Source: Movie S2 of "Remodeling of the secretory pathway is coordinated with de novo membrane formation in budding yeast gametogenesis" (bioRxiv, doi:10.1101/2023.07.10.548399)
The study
The authors induce Saccharomyces cerevisiae (SK1 strain) to sporulate and follow the organelles of membrane traffic during meiosis and while the prospore membrane (PSM), the new membrane that encloses each future spore, is being made. They compare wild-type cells with mutants.

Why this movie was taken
It shows a living gip1Δ cell in meiosis. Gip1 is a sporulation-specific targeting subunit of protein phosphatase 1. Green is Sec13-GFP, a COPII coat protein marking endoplasmic reticulum exit sites (ERES); red is mCherry-Spo20(51–91), marking the PSM. Single merged panel. 3D time-lapse by super-resolution spinning-disk confocal microscopy (SCLIM); stacks of about 50 planes 0.2 µm apart, deconvolved and shown as maximum projections. 40 frames; the frame interval and the scale bar length are not stated, and no clock is visible in the frames supplied.

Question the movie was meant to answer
In a cell lacking Gip1, how do the PSMs and the Sec13-GFP signal change over time, and where is the green signal relative to the PSMs?

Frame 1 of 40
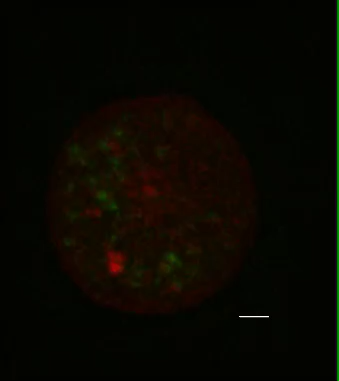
This is a single diploid yeast cell turning itself into a case for spores. In normal sporulation, post-Golgi vesicles gather at the four spindle pole bodies in meiosis II and fuse into prospore membranes, which grow as cups around the nuclear lobes and close to enclose four haploid genomes. That growth needs a large supply of lipid and protein, which begins at ER exit sites, where the COPII coat, including Sec13, buds cargo vesicles toward the Golgi. Gip1 directs the phosphatase Glc7 to sporulation-specific tasks, and in other work it is needed for septin organization along the prospore membrane and for spore wall formation. The movie asks whether exit sites persist, and where they lie relative to the new membranes, without it.

The cell appears to be at or before the start of membrane assembly. The Spo20 probe, which binds acidic lipids, marks one strong compact patch and a few weaker ones, but no cups or rings; the patches could be early prospore membranes or precursor vesicle clusters. Its faint signal reaching the cell edge probably reflects plasma membrane and unbound probe. Sec13 sits in many small puncta, unevenly scattered through the cytoplasm and mostly separate from those patches, so exit sites are present but not visibly organized around prospore membranes.

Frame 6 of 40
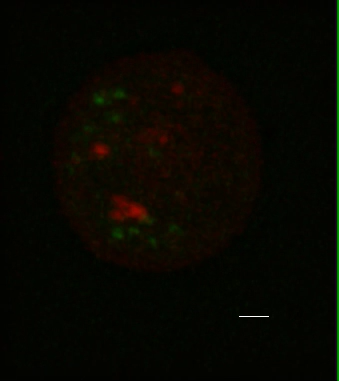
The cell is now adding membrane at its main Spo20-marked site, so prospore membrane assembly is probably under way without Gip1. The compact patch varies at first, resolving into two spots and then one, but in the last two frames it broadens into a lobed, claw-like structure larger than before. Fusion of post-Golgi vesicles would explain this growth. The lobes could be one young cup seen obliquely or two neighbouring membranes overlapping in the projection. Smaller Spo20 foci persist elsewhere, and no closed ring is visible yet.

Sec13 has gone from many scattered puncta to fewer, more distinct ones in two groups, one on the far side of the cell and one beside the growing patch. The number roughly halves by the second frame, yet the summed signal in puncta is no lower at the end of this interval than at its start. Exit sites are therefore more likely gathering or merging than losing their coat, though weak puncta near detection could be missed. The nearby group lies mostly outside the patch, touching its edge; projection cannot show whether they truly contact. Much of the remaining cell lacks bright puncta, perhaps because a vacuole fills it.

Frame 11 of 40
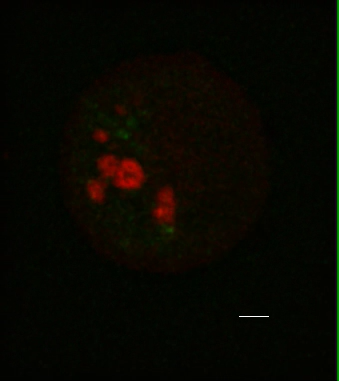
The cell has moved from one dominant membrane site to several prospore membranes growing in parallel, so initiation and early expansion do not require Gip1. Smaller Spo20-marked foci enlarge beside the main patch, leaving about four substantial bodies, as expected if each meiosis II spindle pole nucleates one. The largest now has a dim centre, consistent with a cup viewed end-on around a nuclear lobe, though this does not show closure. Another lengthens away from the cluster, either by vesicle fusion or because a small focus beside it joined or overlaps it in projection. All lie in one half of the cell.

Exit sites probably shed most of their COPII coat at the start of this interval: the summed Sec13 signal in puncta falls by about two thirds in one frame step and then stays low. The diffuse cytoplasmic signal does not fall with it, so coat dispersing into the cytosol fits better than bleaching. The remaining puncta lie mainly outside the membranes, one touching the tip of the elongated body; none is clearly enclosed. The membranes therefore grow while visible exit sites are scarce, perhaps using cargo already exported or vesicles already stored.

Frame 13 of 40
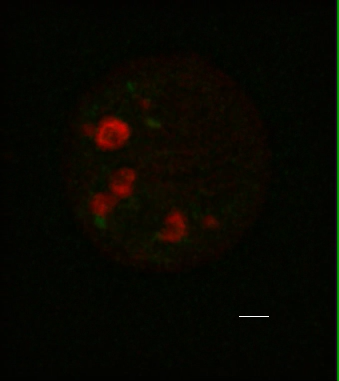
The cell is spreading its prospore membranes apart while remodelling them, probably because meiosis II spindles and nuclear lobes are moving the spindle pole bodies to which the membranes are attached. The largest membrane leaves the cluster in one frame step, if its identity is followed correctly, and then shows a clearer ring with a dim centre. That fits a widening cup seen end-on, but not necessarily a closed one. The elongated body becomes compact and then crescent-shaped, as a tilting cup would look, so its earlier lengthening may have been partly a change of view. Two smaller membranes stay close together, and minor Spo20 foci persist, perhaps as unfused precursors.

Sec13 is faint and diffuse midway, tinting the edges of two membranes, then appears in a few distinct spots: one against a smaller membrane, the others outside the large ring. This return argues against bleaching alone; some exit sites probably persist or reassemble. None is clearly inside a membrane, and the brief overlap could be projection.

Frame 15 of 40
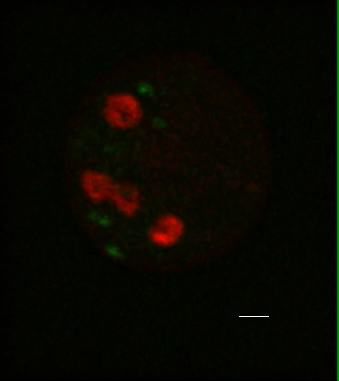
The four prospore membranes are still expanding and rounding up without Gip1, and they may be consuming the last of their precursors. The largest ring widens slightly, the crescent fills out into a rounded body with a small dim centre, and the two smaller membranes enlarge and develop dim interiors. The minor Spo20 foci beside them disappear one after another. One lay just beside the largest ring, which then moved to its position, so fusion is plausible, though overlap or dispersal would look the same. The two smaller membranes overlap and then form a dumbbell; they are probably neighbours touching or superimposed in projection, since no merging is resolved.

Sec13 is recovering, as its spots brighten and broaden beside the largest membrane, beside the pair and near the cell edge. This strengthens the case for exit sites reassembling their COPII coat. All the distinct spots are outside the membranes; only a faint haze overlaps them, too weak to show enclosed exit sites.

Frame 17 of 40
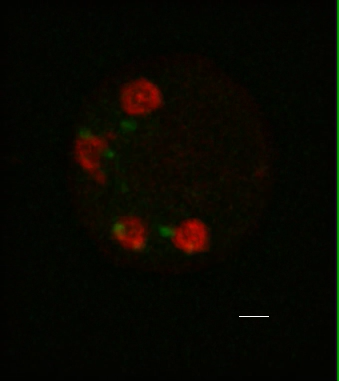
The four prospore membranes are separating into distinct compartments while still growing, probably as the meiosis II nuclear lobes they grow around move apart. The dumbbell resolves into two bodies within one frame, confirming that it was two neighbours rather than a fusion. All four then spread along an arc near the cell edge, around a region almost empty of signal that may be vacuole. Together they cover about a sixth more area than two frames ago, so membrane is still being added, although tilting also alters each outline. The largest goes from a clear ring to a disc with a central spot, and one neighbour becomes irregular with a short tail, either from tilting or from uneven membrane growth. A small Spo20 focus beside that neighbour suggests precursors are not fully used up.

Sec13 spots now sit mostly close to the membranes: two flank the irregular one and another abuts a rounded one. One overlaps the edge of a fourth membrane, the clearest overlap of a distinct spot so far, but it could lie at the cup's mouth, inside it, or above or below it. Exit sites still persist, mainly outside.

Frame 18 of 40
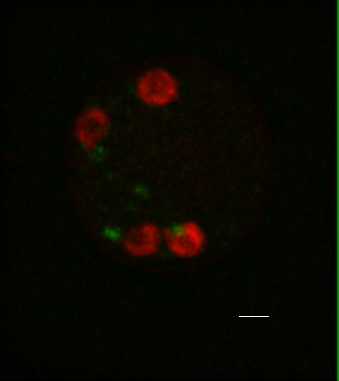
The four prospore membranes are rearranging rather than visibly growing. The lower two, which had just separated, are almost touching again, so the earlier spreading was not a steady separation driven only by spindle elongation; nuclear movement or tumbling of the membranes probably contributes. The irregular membrane now appears as a ring with a dim centre and a short taper. A cup turning toward end-on view would explain this, though real rounding is possible. The small Spo20 focus beside it is gone, through fusion, dispersal or overlap.

The Sec13 spot that overlapped one lower membrane now seems to lie just outside it. If it is the same spot, it stayed nearly in place while the membrane moved away, so it was probably never enclosed. Another spot now overlaps the neighbour's rim, at a gap in the Spo20 signal, perhaps at the cup's mouth or above or below it. Other spots sit by the tapered end and in open cytoplasm, while the one near the largest membrane has vanished. Exit sites remain dynamic and mainly outside.

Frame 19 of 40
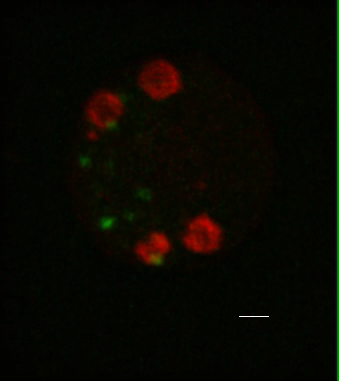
The four prospore membranes keep shifting and tilting, with at most slight growth. The lower pair moves apart again while the upper two draw closer, so the movement is not uniform spindle-driven separation. The right-hand lower membrane now looks like a fuller ring, while its neighbour becomes notched without shrinking, probably a cup turning to a different view. The tapered membrane has rounded up, and a separate Spo20 focus lies just beyond it, where the taper pointed. The focus that seemed to vanish earlier may therefore have been overlapped rather than fused, although a shed fragment or new vesicle cluster is possible.

Sec13 no longer marks the right-hand lower membrane's rim, so that overlap was transient and gives no evidence of a trapped exit site. Other spots now overlap the edges of the notched and rounded membranes, but the brightest sits in open cytoplasm, with another nearer the cell edge. Exit sites remain mainly outside.

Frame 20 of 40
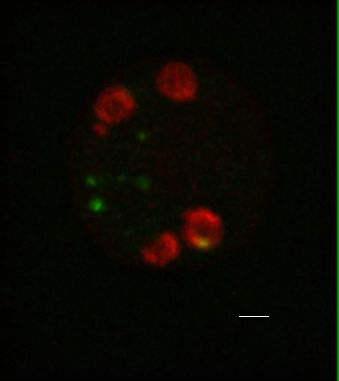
The prospore membranes are still enlarging: together they cover about a tenth more area than one frame ago, with three of the four contributing. The right-hand lower one gains most and shows a rounder ring with a dim centre, partly perhaps through turning toward end-on view. Sec13 again marks this membrane, now as a distinct spot on the outer part of its rim, facing the cell edge. This weakens my last note's reading: overlap there recurs, so an exit site could be held near or inside this membrane and brighten intermittently. A passing site above or below it remains possible.

The small Spo20 focus moves together with its rounded neighbour, keeping nearly the same spacing, so it is probably attached to it or tethered nearby rather than drifting freely. Sec13 has left the edges of that membrane and the notched one, while a spot appears in nearby cytoplasm, perhaps the one that detached. The brightest exit site and the one near the cell edge draw closer but stay separate. Most visible exit sites thus remain outside the four membranes.

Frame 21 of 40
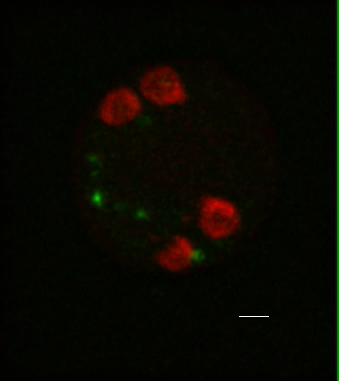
The right-hand lower prospore membrane parts from an exit site that lay over its rim, which argues against Sec13 being held inside it. The membrane shifts away from its neighbour, and its rim no longer carries Sec13. A distinct spot now lies in the gap the membrane left, against the neighbour's edge and close to where the rim spot was. If it is the same exit site, it moved a short way in the opposite direction while the membrane left, so I withdraw the suggestion in my last note that it was held there. Coat loss at one site and assembly at another could look similar.

The upper membranes move almost into contact, while all four keep about the same total size, so this is mainly repositioning. The Spo20 focus that accompanied the left upper membrane is no longer visible, through fusion, dispersal or overlap; it has seemed to vanish before. The brightest exit site persists in open cytoplasm, with weaker sites rearranging nearby, so COPII assembly continues, predominantly outside the membranes.

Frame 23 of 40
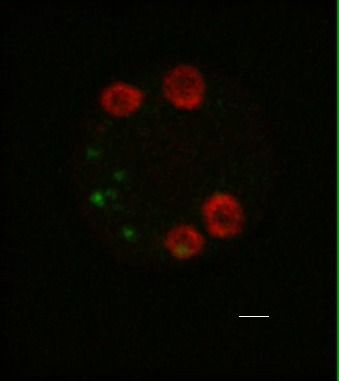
The lower-left prospore membrane is probably a tumbling cup with an exit site at or near its mouth. In successive frames it is notched with Sec13 at one edge, then a crescent with a Sec13 spot in its gap on the opposite side, then a ring with a weaker spot within its outline. A site moving with the cup would explain this, reopening the possibility of association or enclosure that my last note argued against. Separate sites assembling and disassembling, or one passing above or below, could look the same.

The upper membranes separate and the lower pair draws close, while three of the four show clearer dim centres; their sizes change little, so turning explains this better than growth. A Spo20 focus beside the right-hand lower membrane gives way to a shoulder on its rim, which then smooths, consistent with precursor fusion but also with overlap. The brightest exit site persists near the cell edge while others rearrange around it, so most remain outside.

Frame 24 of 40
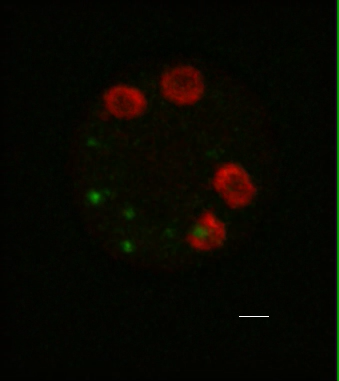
The lower-left prospore membrane now carries a Sec13-marked exit site along with it, which strengthens the idea that the site is held at, or inside, the cup's mouth. The membrane shifts along the cell edge and turns from a ring into a crescent, and the spot travels a similar distance to sit brighter in the gap, facing the cell interior. This repeats the crescent-with-spot view of two frames ago. The gap suggests an opening not yet closed, through which ER continuous with the nuclear envelope could pass, though uneven Spo20 labelling or a site above or below could mimic it.

Its right-hand neighbour moves the same way along the periphery, while the upper pair barely shifts. No membrane clearly grows. A weak Spo20 focus now abuts the left upper membrane, perhaps a tethered precursor. The brightest exit site stays near the far cell edge and others rearrange in open cytoplasm, so most Sec13 remains outside.

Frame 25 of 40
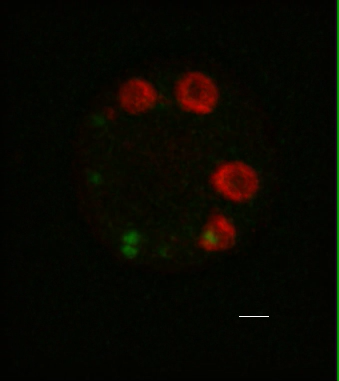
The lower-left prospore membrane keeps its Sec13 spot for another step. Both shift a similar distance along the cell edge, and the spot stays on the side facing the cell interior, so an exit site held at or inside the cup's mouth becomes more likely. The spot is smaller now and the gap around it less open, through tilting or partial narrowing of the mouth. Some of the movement may be whole-cell drift, and projection still cannot prove enclosure.

The left upper membrane looks smaller and more filled while its neighbour shows a clearer ring, again probably turning cups rather than lost or added membrane. The Spo20 focus, which abutted the left upper membrane, is now separated from it by a gap, so any tether is loose.

Outside the membranes, the formerly brightest exit site has probably dimmed, while two sites now sit almost touching near the lower cell edge. They could be converging sites or newly assembled coat; most Sec13 remains outside.

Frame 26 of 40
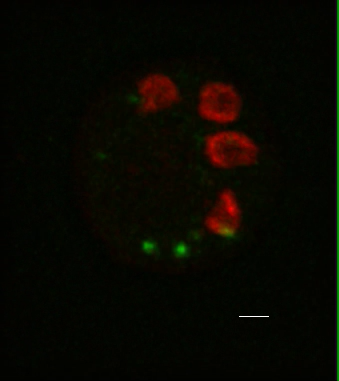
The membranes and exit sites are probably being carried together around the cell edge by cytoplasmic movement, perhaps around a large vacuole. The upper pair shifts one way along the edge and the lower pair the other, crowding three membranes together while the cell outline stays in place. Nearby Sec13 spots in open cytoplasm, if matched correctly, shift in step with them. Travelling with the lower-left membrane was therefore weaker evidence for a held exit site than I suggested. Its spot now lies on the rim facing the cell edge, which fits either a turned cup or a separate site nearby.

That membrane is now more wedge-shaped and its right-hand neighbour longer and tapered, probably tilted cups rather than growth. The Spo20 focus is no longer distinct; the left upper membrane's ragged edge may overlap or have absorbed it.

The nearly touching Sec13 sites have become two well-separated bright sites, either by separating or by one pair coalescing while a neighbour gained coat. Most Sec13 remains outside.

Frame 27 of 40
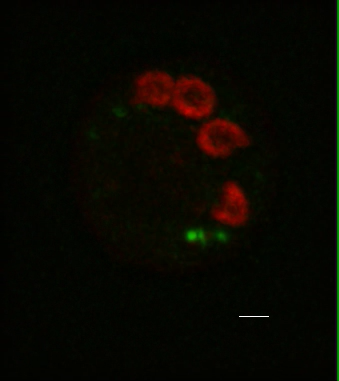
The prospore membranes and exit sites are still circulating around the cell edge, but not as a rigid set. The left upper membrane barely moves while its neighbour closes the gap and now touches it in projection, and the next two follow in the same sense, leaving three membranes in a chain and the wedge-shaped one apart.

The wedge-shaped membrane no longer carries Sec13: its rim is clear, and a spot lies just outside it. Either that exit site stayed nearly in place as the membrane moved off, or it lost its coat while the two bright sites swept along the edge to beside the membrane. Both weaken the earlier idea of a site held in this cup's mouth.

The tapered membrane now shows a clearer dim centre and a notch beside its taper, probably a tilted, perhaps unclosed cup. Sizes hardly change, so growth is slow or finished, yet bright exit sites persist, all outside the membranes.

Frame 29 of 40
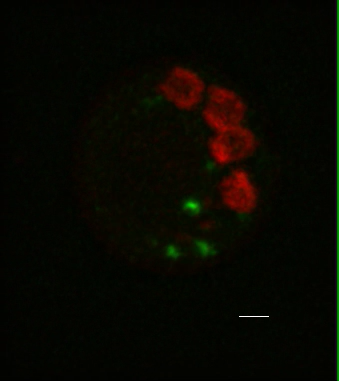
The cell is gathering its four prospore membranes into one chain along the cell edge while its brightest exit sites spread apart elsewhere, so the two are not moving as one set. The upper three membranes shift one way along the edge and the lowest shifts back toward them, which a single circulating flow would not explain. Sizes change little. The wedge-shaped membrane becomes an oval with a dim centre, then a ragged, filled body, and the taper beside its neighbour shortens, again probably through turning cups.

Sec13 resolves from two bright sites with a weaker streak between them into three, which then separate, the brightest moving toward the cell interior. The streak may have been a third site gaining coat. Fainter spots briefly overlap the rims of two membranes, then lie just outside them; a trace within the lowest is too weak and brief to show enclosure. Dim Spo20 patches now appear among the bright sites, perhaps vesicles or other acidic membranes not incorporated into the prospore membranes. Distinct exit sites therefore remain outside.

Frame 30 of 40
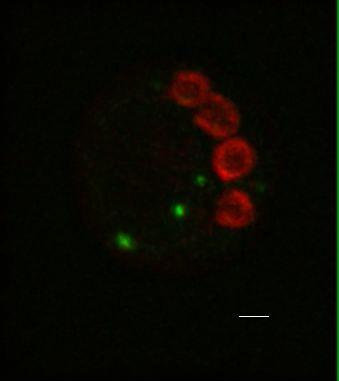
The four prospore membranes now all look like hollow, smoother-edged compartments at once, so they may be rounding up around their contents rather than merely tilting. The third in the chain is a nearly complete circle, and the lowest has gone from a ragged, filled body to a ring. In wild-type cells membranes round up and close after the coat at their open edge is removed, but cells lacking the extension factor Spo71 make small round membranes without closing early (PMC10890087), so roundness does not show closure here. The second membrane still has a notch facing the cell interior and the lowest is uneven on that side. Less movement during the stack could also sharpen the rims. Sizes barely change, and the lower two slide back along the cell edge, so the gathering I described last was temporary.

Sec13 no longer marks the two sites at the lower cell edge, while one bright site appears farther along it, through rapid travel, merging or fresh coat assembly. The interior site persists, more compact, and a smaller one brightens beside the membranes. A trace overlaps the top membrane's rim, too faint to place inside; the distinct exit sites remain outside. The dim Spo20 patches have mostly faded, perhaps dispersing.

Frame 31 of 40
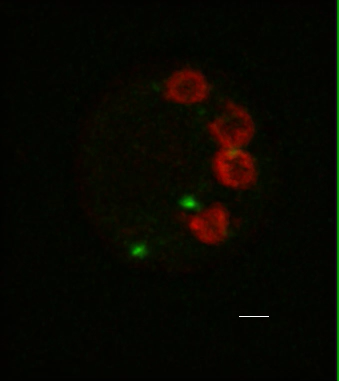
The prospore membranes still look like tilting, perhaps unclosed cups, so the simultaneous rounding I suggested last was probably mostly orientation. The second membrane now shows a wider gap in its Spo20 rim, facing the top membrane and cell interior, where it had a notch before. The lowest has gone from a ring to a filled wedge with an indentation. An open mouth would explain both, but uneven labelling or tilt could too. The lower three move the same way along the cell edge, the lowest farthest, while the top one barely moves, breaking the chain.

Sec13's interior site is now broader and elongated beside the lowest membrane's indentation, and the smaller site near it is gone. The two may have merged, or one lost its coat as the other gained it. This site abuts the membrane but lies outside it, and the other bright site remains near the cell edge. A faint Sec13 trace overlaps the third membrane's rim where it meets the second, which projection cannot place inside.

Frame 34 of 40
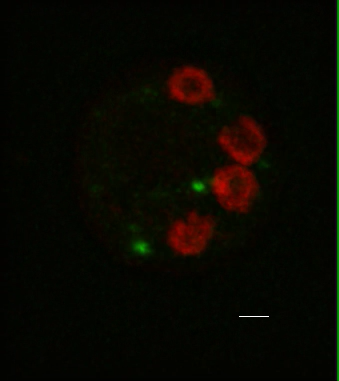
The prospore membranes remain about the same size and are probably still open: the lowest goes from a disc to a C-shaped cup facing the cell interior, then to a ragged body notched on that side. The recurring gap fits an unclosed mouth, though tilt or uneven labelling remains possible.

The interior Sec13 site passes from the lowest membrane to the third, staying outside both, so its contact with the lowest was temporary. It then shifts in step with the third while all four membranes and the site near the lower cell edge turn the same way around the cell, so shared cytoplasmic or whole-cell rotation explains this better than tethering. That edge site had earlier moved the opposite way.

A weak Sec13 trace overlaps the second membrane's rim and then its interior, while a faint spot later lies outside near its junction with the third. If it is one exit site, it probably passed above or below; coat loss and new assembly is the alternative. The bright exit sites persist outside.

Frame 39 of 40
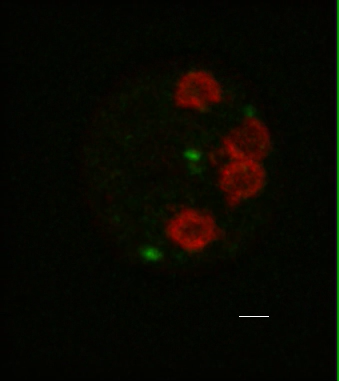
The cell is keeping its main exit sites in the cytoplasm outside the prospore membranes, and contact with a membrane is brief. The interior Sec13 site touches the third membrane, overlaps its junction with the second, then appears back in open cytoplasm with a fainter neighbour, if it is the same site. The site near the cell edge likewise abuts the lowest membrane for one frame and parts from it. Faint Sec13 traces within the top and lowest membranes each last about one frame, too briefly to show enclosed exit sites.

The membranes stay about the same size. The lowest alternates between a C-shape and a fuller outline before ending as a ring, and the top one ends with a gap facing inward. Tilting, unclosed cups would explain both, so the final ring alone does not show closure.

A small Spo20 focus appears between the lower two membranes and shifts toward the third, which then bears a short protrusion. A late-arriving precursor may have docked or fused there, though overlap or a new projection could look the same.

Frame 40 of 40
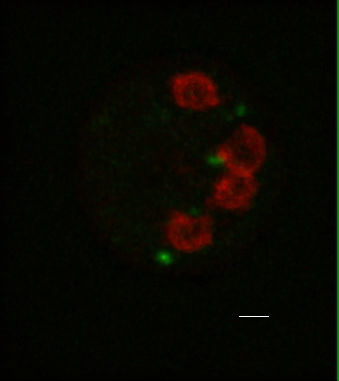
The cell ends the movie with its brighter exit sites still in the cytoplasm outside four prospore membranes, with contacts continuing to change. The interior Sec13 site now touches the second membrane, overlapping a compact Spo20 focus on its inward side. That focus was fainter and looser one frame ago, so a precursor may have docked or condensed there, though a fold or superimposed membrane could look the same. Another Sec13 spot, which abutted this membrane's outer end, is now separate from it.

The lowest membrane returns from a ring to a C-shape facing the cell interior, while the top one loses its gap, again fitting tilted, perhaps unclosed cups. A faint Sec13 spot sits at the lowest membrane's gap, but not clearly within.

Without Gip1, this cell thus builds four membranes but shows no lasting exit site inside any, and the membranes remain small, about a fifth of the cell's width. In the study's wild-type movie, Sec13 spots appear within the membranes' outlines while these are still small, and the membranes then elongate until they crowd together. That contrast fits Gip1 helping to establish exit sites inside, and Gip1 with Glc7 is needed for membrane extension (PMC10890087). One cell of each kind cannot show cause, and projection could hide weak enclosed sites.

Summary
Sporulating yeast fuse post-Golgi vesicles into four prospore membranes around the meiosis II nuclear lobes, a supply chain that begins at COPII-coated ER exit sites. No interval is given, so times are frame numbers. At frame 1, Sec13 marks many scattered exit sites and Spo20 a few compact patches. Sec13 puncta first gather into fewer spots, then lose about two thirds of their summed signal between frames 6 and 7 and reach a minimum at frame 12, while four membranes grow. Prospore membrane initiation and early expansion therefore do not need Gip1. From frames 13–15 the membranes round up and Sec13 recovers as a few larger spots, reaching about three times its frame 6 level by frame 29. By frame 17 four separate membranes lie along the cell edge. They keep enlarging until about frames 20–26, then stay nearly level in size while shifting and tilting, probably around a vacuole, and end on one side of the cell. Bright exit sites persist in the cytoplasm to frame 40, touching membranes only briefly. Closure was never shown.

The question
Without Gip1, four prospore membranes form, cover about 70% of their later area at frame 17, and level off by about frames 20–26, each about a fifth as wide as the cell. Sec13 falls to few, weak spots by frame 12, then returns as a few distinct spots that lie mainly outside the membranes. From frame 14 on, only about 5–10% of the Sec13 spot signal falls within the membrane outlines, little different from the roughly 10% of the projected cell they cover, so chance overlap could explain it. Overlaps at frames 17–20 and 22–26 were transient; the longest, at one membrane's possible mouth, had ended by frame 27, and later traces were faint and brief. In the study's wild-type movie (S1), about 80–90% falls within the outlines after the membranes take shape, and these grow to cover roughly three times as much of the cell. The movie therefore answers the question: the exit sites return outside, and the membranes stop small. Projection cannot exclude weak or brief enclosed sites, and one cell of each kind cannot by itself show that Gip1 is responsible.

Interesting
1. Sec13 puncta collapse while the membranes first expand, then return as fewer, larger spots, outside the membranes. Diffuse Sec13 does not fall with the puncta, so the coat probably disperses and reassembles rather than bleaching. The recovery is fairly certain, its cause is not. The wild-type cell also loses puncta early but regains them inside, so Gip1 may matter for where exit sites return. Imaging Sec13 with Sec16, an ER marker and a spindle marker would separate coat loss from ER reorganization and stage it.

2. The membranes stop small although bright exit sites are available outside, and gaps recur in their Spo20 rims, including the lowest membrane's C-shape at frame 40. Extension may need exit sites inside; Gip1 could also act on extension by another route. The membranes may stay open, but confidence is low because tilt could explain the gaps. A leading-edge marker such as Don1, 3D rendering, and bleaching of a cytosolic fluorophore inside the membranes would test closure.

3. Membranes and exit sites move around a region nearly empty of signal, sometimes together and sometimes in opposite directions. Cytoplasmic flow around a vacuole is plausible, with moderate confidence, though whole-cell rotation may contribute. Labelling the vacuole and cell wall, then depolymerizing actin or microtubules, would distinguish these.

